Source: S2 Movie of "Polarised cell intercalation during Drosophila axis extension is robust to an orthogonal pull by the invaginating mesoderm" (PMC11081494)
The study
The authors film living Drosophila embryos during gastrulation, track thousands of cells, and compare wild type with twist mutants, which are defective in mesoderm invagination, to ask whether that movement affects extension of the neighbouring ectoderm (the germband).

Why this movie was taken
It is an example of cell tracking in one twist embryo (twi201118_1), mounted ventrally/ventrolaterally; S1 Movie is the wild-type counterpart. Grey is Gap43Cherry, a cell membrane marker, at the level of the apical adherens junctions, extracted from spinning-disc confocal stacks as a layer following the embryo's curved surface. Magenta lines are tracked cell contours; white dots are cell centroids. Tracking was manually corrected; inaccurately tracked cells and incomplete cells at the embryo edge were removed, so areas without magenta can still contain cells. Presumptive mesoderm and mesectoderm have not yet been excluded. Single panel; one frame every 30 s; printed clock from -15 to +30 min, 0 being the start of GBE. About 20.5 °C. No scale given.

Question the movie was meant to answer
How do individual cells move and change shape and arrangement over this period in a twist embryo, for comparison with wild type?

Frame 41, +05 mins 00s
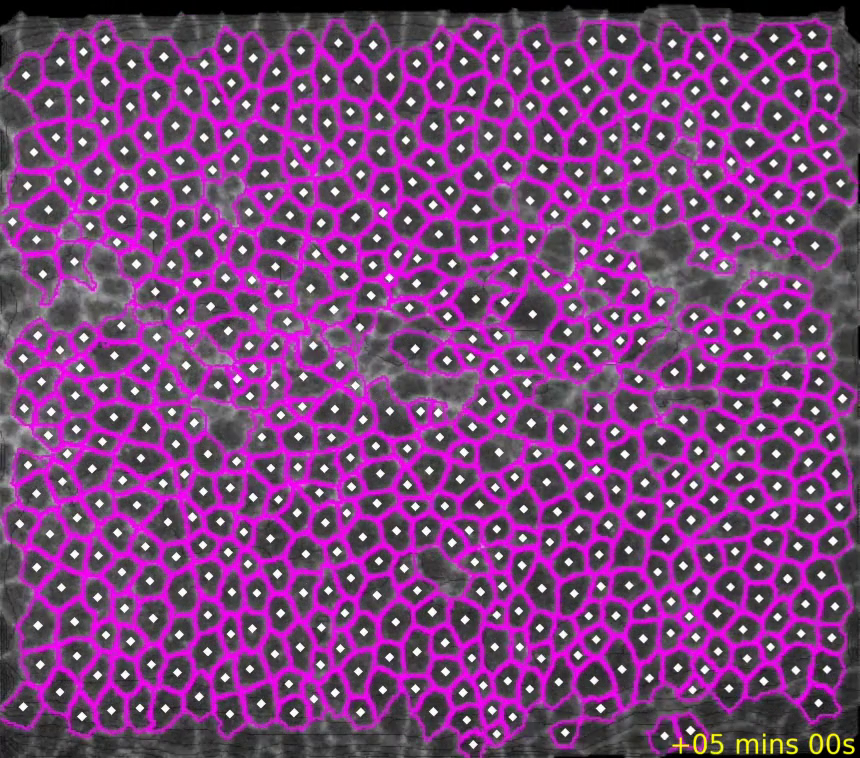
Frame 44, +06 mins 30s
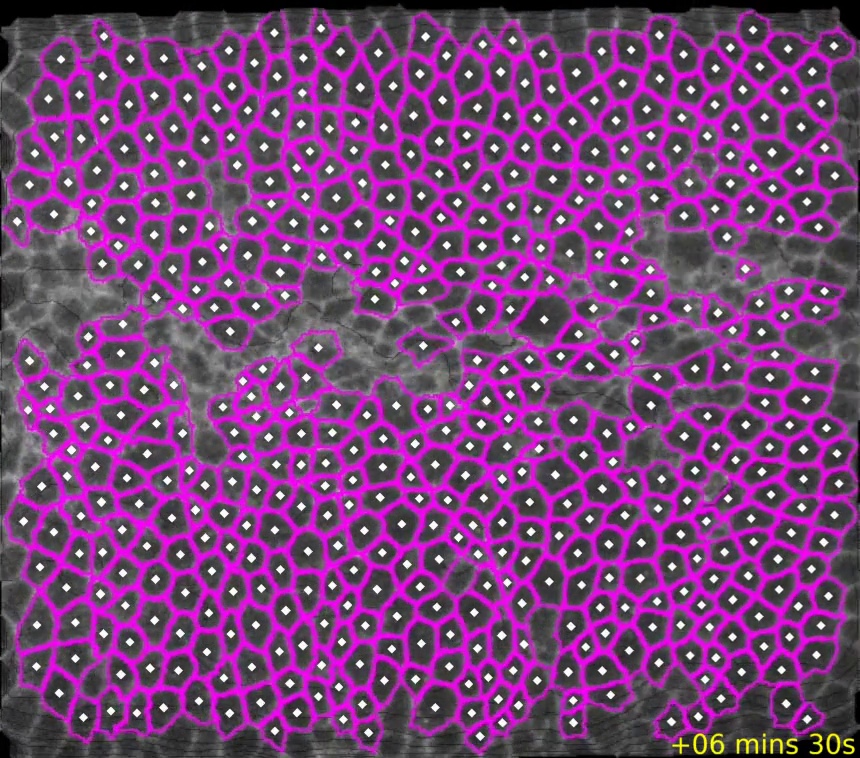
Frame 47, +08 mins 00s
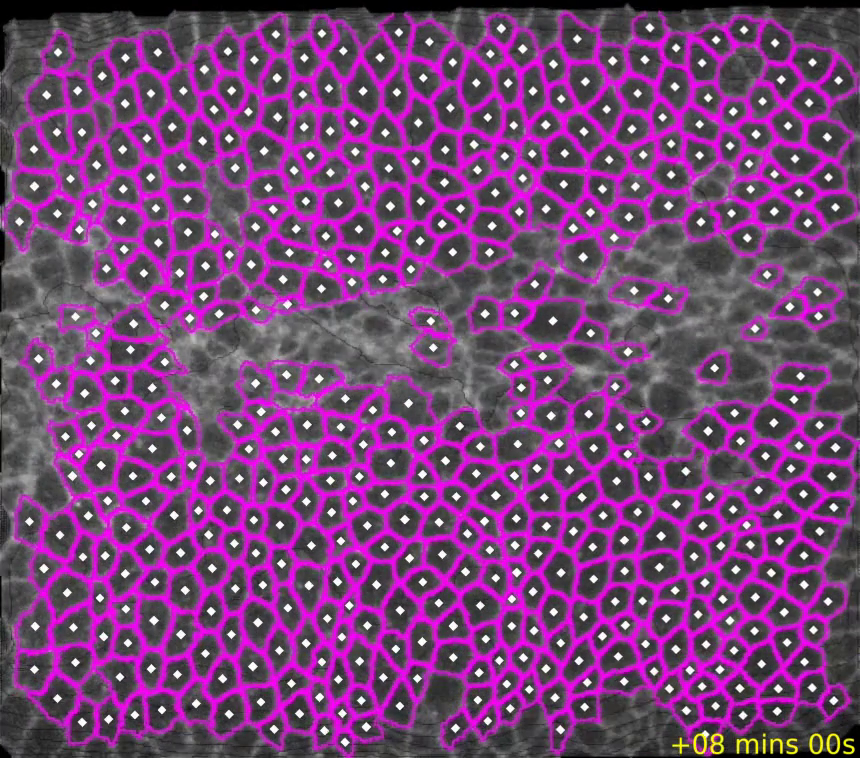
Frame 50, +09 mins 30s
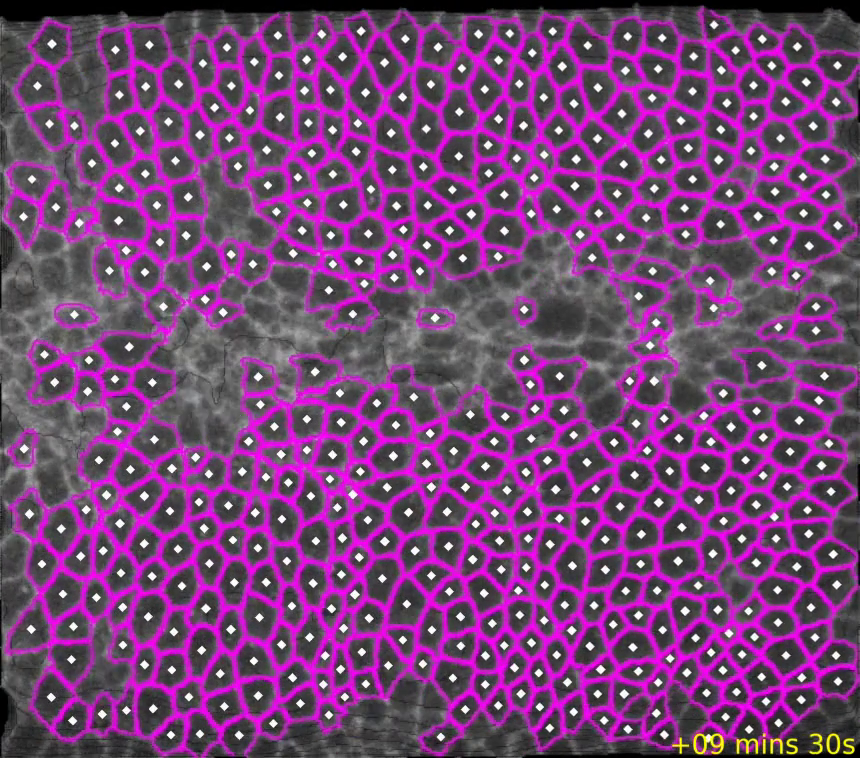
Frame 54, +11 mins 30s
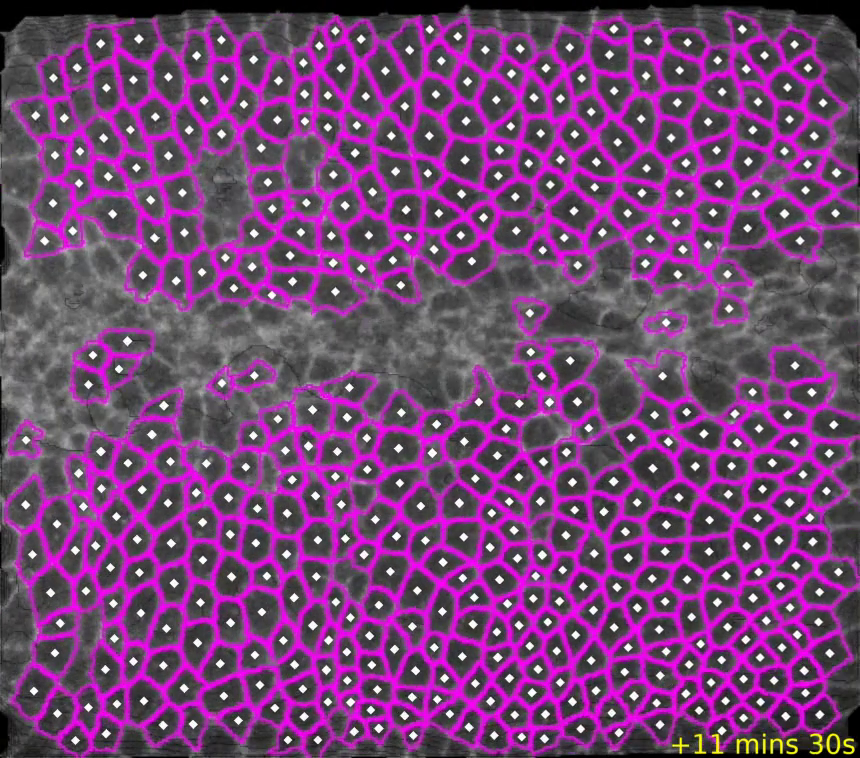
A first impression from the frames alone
Rapid loss of the ventral junctional lattice may be junction disassembly rather than sinking. Seen: between about +5 and +8 min most of the band changes from outlined apices to haze with small blurred outlines, then to fine-grained texture. It stays at the surface, forms no closed furrow and does not recover its pavement. The notes propose crowding, tilting or sinking. Established: Snail promotes adherens-junction loss in mesoderm, while actomyosin contractility protects and strengthens those junctions. Inference: residual Snail activity with too little Twist-driven myosin could dissolve or displace junctions in cells that remain outside. The abrupt, fate-like band edges fit this. A change in the depth of the extracted layer is the main alternative.

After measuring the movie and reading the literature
Ventral twist cells blur; junction loss not shown
In one twist mutant fly embryo the belly cells lose their crisp outlines within minutes; their small crowded tops and a patchy dip of about a micrometre fit this better than permanently dissolving junctions, but the movie itself cannot tell cause from imaging depth.

What cannot be tested comes first: one twist embryo, one extracted layer, no cross-section and no E-cadherin. Gap43 marks membrane and was filtered at acquisition. Cause is therefore inferred.

The loss of outlines is real. Tracked cells in the band fall from 121 at frame 41 to 77 at frame 47 and 51 at frame 55, while flank density holds to frame 57. There is no focus jump. Part of the effect is missing overlay: blurred cell profiles remain at frames 45-53. My two automatic lattice measures failed their controls, so the change of texture is judged by eye.

The band does not simply stay in one plane. Thin dark lines are, in the authors' words to a reviewer, borders between z-levels; the z-step was 1 um. They cross 0 of 740 band columns at frame 29, 200 at 45, 289 at 49 and 460 at 61; the wild-type furrow has them in all 740 at frame 29. Rows between the band and the lower image edge have almost none. This suggests a patchy dip of about a micrometre; its inward direction is inferred. It is not the whole story: only 25-39% of columns have seams while outlines fade, 2 of 10 bins lose tracks without earlier seams, and the bin correlation is significant in 3 of 18 frames.

Dissolving junctions fare worse as the main cause. Band myosin is weaker than in the flank but rises. Outlined cells appear in lateral parts of the band at +22 to +30 and in the band at 50-60 min, although a midline strip stays irregular. Fixed twist examples show fragmented pTyr at stage 6, a ventral gap at stage 7 and continuous outlines at stage 8. In twi1 embryos E-cadherin in ventral cells resembles that of neighbours and no EMT occurs. Against me, Fig 3C shows punctate band myosin at +10 min, so a transient weakening of junctions remains possible (0.23 as a mixed cause).

The shallow, unstable groove in twi1 is known from sections (PMC4051702), and Snail-driven junction loss opposed by contractility is a known idea. What is left as new is the timing in one embryo. I hold crowding plus a shallow dip at about 0.5, and dissolution as the main cause at about 0.12. E-cadherin cross-sections at +5 to +15 min would decide.

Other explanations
A. Snail-driven junction dissolution with too little myosin (first reader), about 0.12 as main cause. FOR: punctate band myosin at +7 to +13 and in Fig 3C; stage-6 twist pTyr in mesoderm is short fragments and dots; Snail lowers Baz/junctions in normal mesoderm and myosin restores them. AGAINST: band myosin is below flank but rises (bright fraction 0.005 frame 33, 0.082 at 45, 0.169 at 57, 0.215 at 90; rough, because unmasked flank area is small); outlined cells in parts of the band at +22 to +30 and +50 to +60; continuous pTyr outlines between sim rows in the stage-8 example; snail reduced and patchy in twist (legend only); E-cadherin not reduced and no EMT in twi1. Whether outlined cells at +22 are the same cells that blurred was not tracked. Gap43 reports membrane, not junctions.
B. Layer or tracking artefact with no tissue change, about 0.1. FOR: layer follows ectoderm; seams; filtered channel. AGAINST: myosin projection and fixed tissue also look different in the band.
C. Mitotic rounding or extrusion, about 0.05. FOR: some large dark round cells. AGAINST: pH3 mostly in sim-positive edge cells; no mesodermal pH3 in twi RY50/twi1.
D. Transient junction weakening or fragmentation combined with crowding, then re-formed outlines, about 0.23. FOR: stage-6 pTyr, Fig 3C and punctate myosin, then later outlines. AGAINST: ectodermal stage-6 pTyr is also partly dotted; no E-cadherin in time.

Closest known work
Nearest opened: PMC4051702. Same: twi1 null, ventral cells constrict inconsistently, minor furrow is lost, cells rejoin the ectodermal layer. Differs: fixed transverse sections; E-cadherin similar to neighbours, which speaks against dissolution. Left as new: only the minute-scale surface timing in one embryo. PMC7054018 (opened): contractility protects junctions from Snail-mediated disassembly, citing Weng & Wieschaus 2016. PMC11321041 (opened): Snail-dependent Baz/junction reduction, regained with myosin; the passages read concern moat, not twist. PMC4738385 (Weng & Wieschaus 2016): not in the open collection, NOT read; whether it tests twist is unchecked.

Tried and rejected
DoG texture and watershed closed profiles: failed controls. First myosin flank measure contaminated by markers, redone. Splice or refocus jump: none found. Bin-by-bin link between seams and lost tracks: weak, 3 of 18 frames. My earlier claim that seams are almost confined to the band was narrowed: the lower image edge has many too. Searches for Weng & Wieschaus 2016 and Martin 2010 did not return them.

